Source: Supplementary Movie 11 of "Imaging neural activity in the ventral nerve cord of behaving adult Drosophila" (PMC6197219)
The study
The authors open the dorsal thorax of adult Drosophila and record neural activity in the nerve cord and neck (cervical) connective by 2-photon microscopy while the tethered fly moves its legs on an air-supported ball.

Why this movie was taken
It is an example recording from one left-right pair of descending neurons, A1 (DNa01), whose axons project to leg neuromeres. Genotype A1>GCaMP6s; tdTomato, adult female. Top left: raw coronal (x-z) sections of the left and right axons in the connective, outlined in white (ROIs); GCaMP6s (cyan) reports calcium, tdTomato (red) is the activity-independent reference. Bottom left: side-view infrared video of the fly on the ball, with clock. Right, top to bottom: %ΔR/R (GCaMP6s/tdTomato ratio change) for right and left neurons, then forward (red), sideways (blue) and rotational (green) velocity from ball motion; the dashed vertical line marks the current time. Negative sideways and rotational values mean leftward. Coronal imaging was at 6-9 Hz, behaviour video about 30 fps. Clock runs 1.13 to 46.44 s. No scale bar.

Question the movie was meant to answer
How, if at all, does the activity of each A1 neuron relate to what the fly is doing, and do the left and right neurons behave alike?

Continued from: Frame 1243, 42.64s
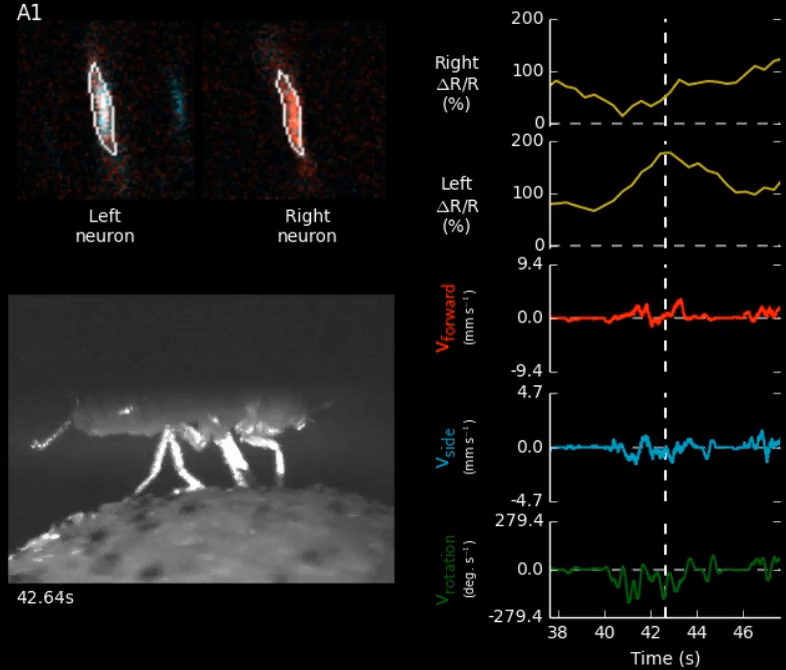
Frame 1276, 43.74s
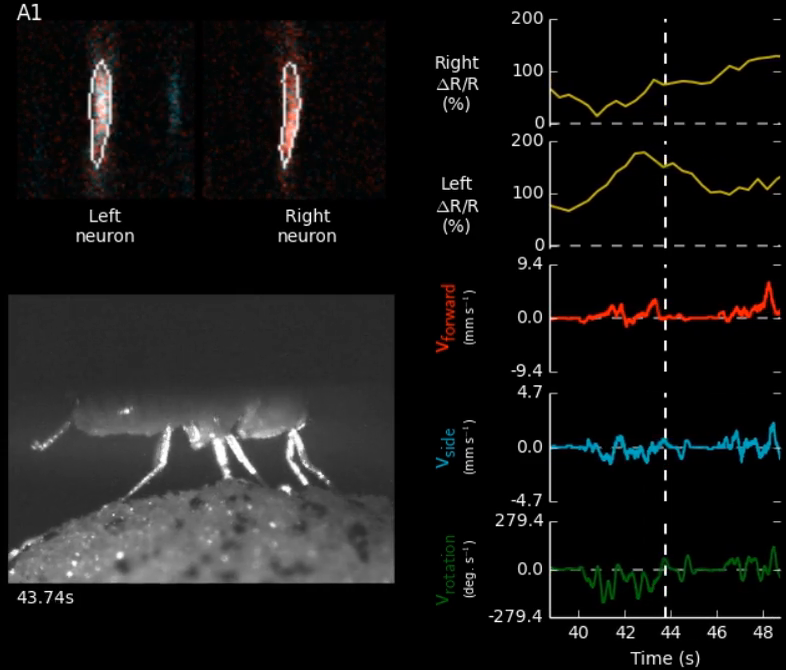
The left DNa01 axon is losing drive as its long turn ends, while its right partner is recruited before the body has reversed direction. Left ΔR/R falls from nearly 180% to about 150%, starting near 43 s while the fly still turns left at roughly 100°/s. Since GCaMP6s lags spiking, left firing had probably already eased.

Right ΔR/R climbs from about 55% to 85% by 43.3 s, alongside a forward surge to about 3 mm/s, with a hindleg swinging and rotation still leftward. It then slips to about 75% as forward velocity collapses and the fly rotates right at only about 60°/s. I discounted forward drive too firmly for this climb: it may contribute to the later part, though the rise began earlier and the left axon once stayed quiet at similar speed. Preparation for the rightward turn is also possible.

A foreleg swings near 43.5 s and is now planted, so the stepping bout is winding down with both axons still raised.

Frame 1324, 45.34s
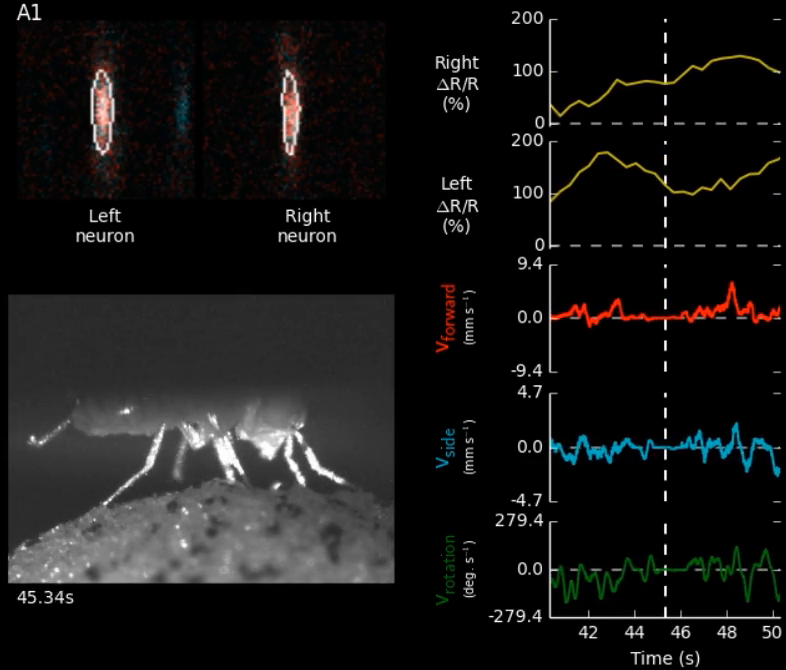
The left DNa01 axon keeps losing drive while its right partner holds steady, as the fly finishes a small reversal of steps and comes to a stand. Left ΔR/R falls from about 150% to 115%, with most of the loss after 44.3 s, and drops fastest once the ball has stopped at about 45 s. Before that, the fly makes only a brief leftward pulse of roughly 60°/s near 44.4 s, then a rightward one of about 75°/s near 44.7 s.

Right ΔR/R stays at 75-80% throughout, with forward speed near zero. Ongoing forward drive therefore does not account for this plateau, and if both axons clear calcium similarly, slow decay does not either. Continued right firing is likely, perhaps as a bias carried from the rightward steps or toward those plotted after 46 s.

The fly has shifted its legs and lowered its proboscis since 45.0 s without moving the ball, yet neither axon rises, again separating these actions from DNa01 drive.

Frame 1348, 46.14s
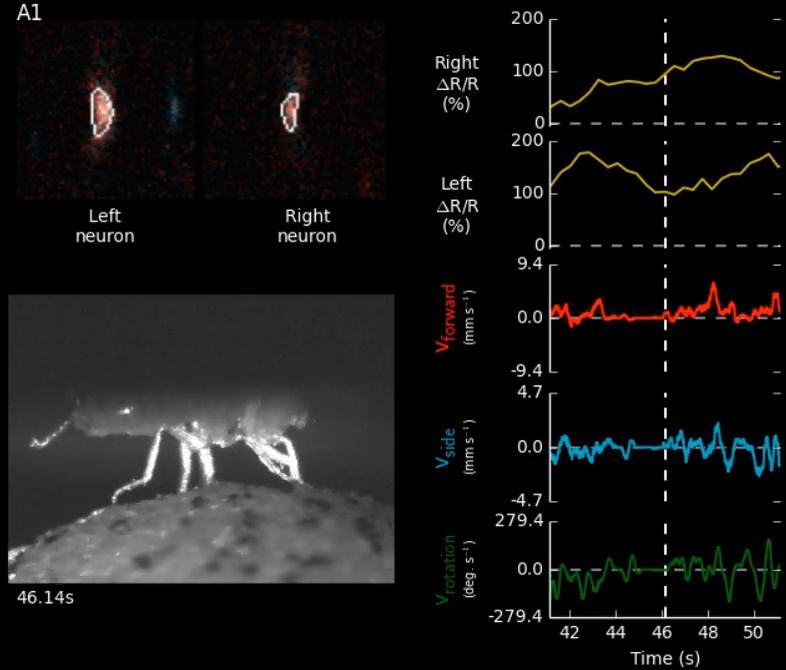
The right DNa01 axon is being recruited as the fly leaves its stand, while its left partner stops losing calcium and levels off. The fly holds its stance, one leg raised, until about 45.65 s. A foreleg then lifts and reaches forward by 45.84 s, a middle leg swings, and by 46.14 s the stance has been rebuilt with the ball clearly moving.

Right ΔR/R climbs from about 78% to 95% over the same period. Plotted rotation is still close to zero, but the ball has been moving since about 45.75 s, roughly 0.25 s before the plotted velocities respond. The right rise therefore accompanies the first steps and cannot be shown to precede the turn; it could reflect the weak rightward rotation plotted next or walking onset itself.

Left ΔR/R settles just above 100%, still higher than the right. Which side is brighter therefore does not by itself tell which way the fly is about to turn, as the left level probably carries history from its long turn, maintained by residual firing or slow clearance.

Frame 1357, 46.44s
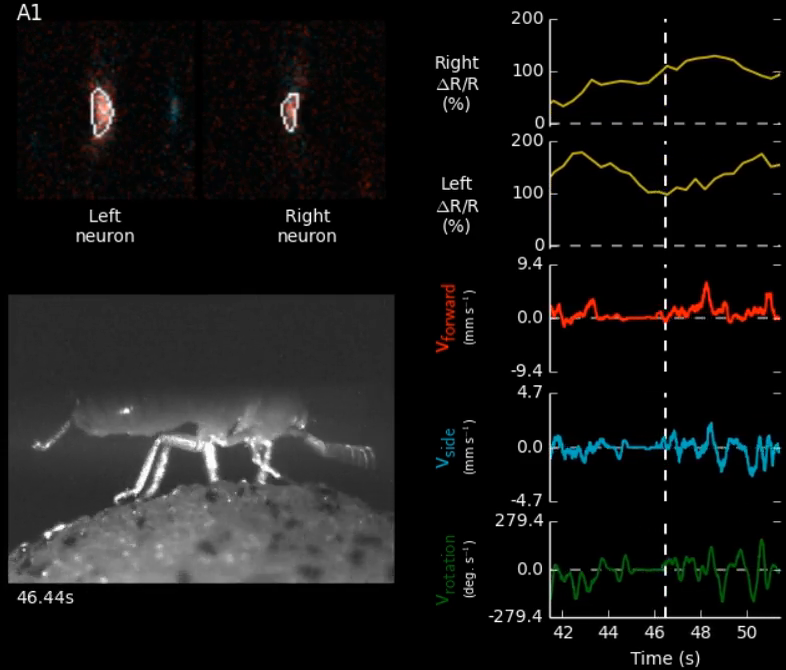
The right DNa01 axon keeps gaining drive as the fly goes from its first steps into rightward rotation, and its calcium now just exceeds its partner's. Right ΔR/R climbs from about 95% to 110%, while the left sits at its low point near 100%. A middle leg swings forward and lands, the forelegs flex, and one foreleg then reaches out ahead off the ball. Plotted rotation is only now turning rightward, at roughly 50°/s, with forward speed near zero. Because plotted velocity trails the visible ball movement and the right rise began with the first steps, it could be steering or part of starting to step.

Across the recording, the two neurons do not behave alike: the right-minus-left difference follows recent rotation (correlation about 0.7) and not forward speed (about −0.1). Their sum instead rises with how much the fly has recently been stepping (about 0.9), so shared walking drive probably adds to side-specific drive. Sidestepping covaries with rotation (about 0.8) and was only partly separated from it, and the elevation during standing remains unexplained. These are correlations from one pair, so they cannot show that DNa01 causes the turns.

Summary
DNa01 neurons are a left-right pair carrying commands from the brain through the neck connective to leg circuits, where unequal drive could steer walking. GCaMP6s/tdTomato reports axonal calcium, a slow proxy for spiking. The fly alternated stands, during which it repeatedly extended its proboscis, with short turning bouts. Right calcium rose to about 95% around a right turn (1.8 s) while the left stayed low, then to 140% during right turns at 13-15 s. As the fly turned left at 16.4 s, the left axon rose to nearly 100% while the right fell. Left drive returned with left turns at 23-26 s (to 120%), and right drive at 34-36 s (to 95%). Quick reversals at 36-38 s left both axons raised. A long left-turning bout from about 40.3 s took the left to nearly 180% by 42.6 s. The left then declined, the right climbed, and by 46.44 s they were similar (about 100% and 110%) as a right turn began.

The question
Partly answered. The two neurons do not behave alike: calcium usually rises on the side the fly turns toward. The frames at 6.93, 15.74, 18.94, 24.64, 36.04 and 42.64 s show this, and the swap between 15.74 and 18.94 s is clearest. The right-minus-left difference follows rotation over the last second or two (correlation about 0.7) and not forward speed (about −0.1). The sum of the two follows recent stepping (about 0.9) and forward speed (about 0.8), so a shared walking component is likely as well. The same split, with the right-left difference following turns toward the more active side, is known from other DNa01 imaging (PMC12778575). Exceptions matter: both were raised at 37.54 s, and the right climbed before 43.74 s while the fly still turned left. Sidestepping covaried with turning (about 0.8), though leftward pulses near 24.3-25.8 s had little. One pair, slow GCaMP6s and no manipulation leave timing and causation open.

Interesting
First, the recently used axon often stayed raised while the fly stood: the left held near 95% at 17.6-18.9 s as the right fell to 30%, and proboscis extensions did not account for it. This could be a lingering directional bias. I am moderately sure that it is more than slow decay, although whole-cell recording found DNa01 hyperpolarised when a fly stopped (PMC12279373); electrophysiology during long stands after turns would test for firing.

Second, this movie cannot show whether DNa01 calcium leads the turn. Calcium points come only every 0.4 s and are joined by straight lines, and plotted velocity starts roughly 0.2-0.4 s after the ball visibly moves in most bouts. Against the first leg movement, the rises at 12.5, 15.8, 34 and 46 s are about simultaneous, and the small one before 22.9 s is within standing fluctuation. In whole-cell recordings DNa01 firing rises just before steering (PMC12279373); faster voltage imaging with tracking of all six legs would test this here.

Third, early bouts were nearly one-sided, but after 36 s both axons were often raised together. Rapid reversals outpacing calcium decay, shared walking drive or rising arousal could explain this; I am unsure which. Comparing isolated and rapidly alternating turns across flies, with simultaneous paired recordings of spikes, would separate them.

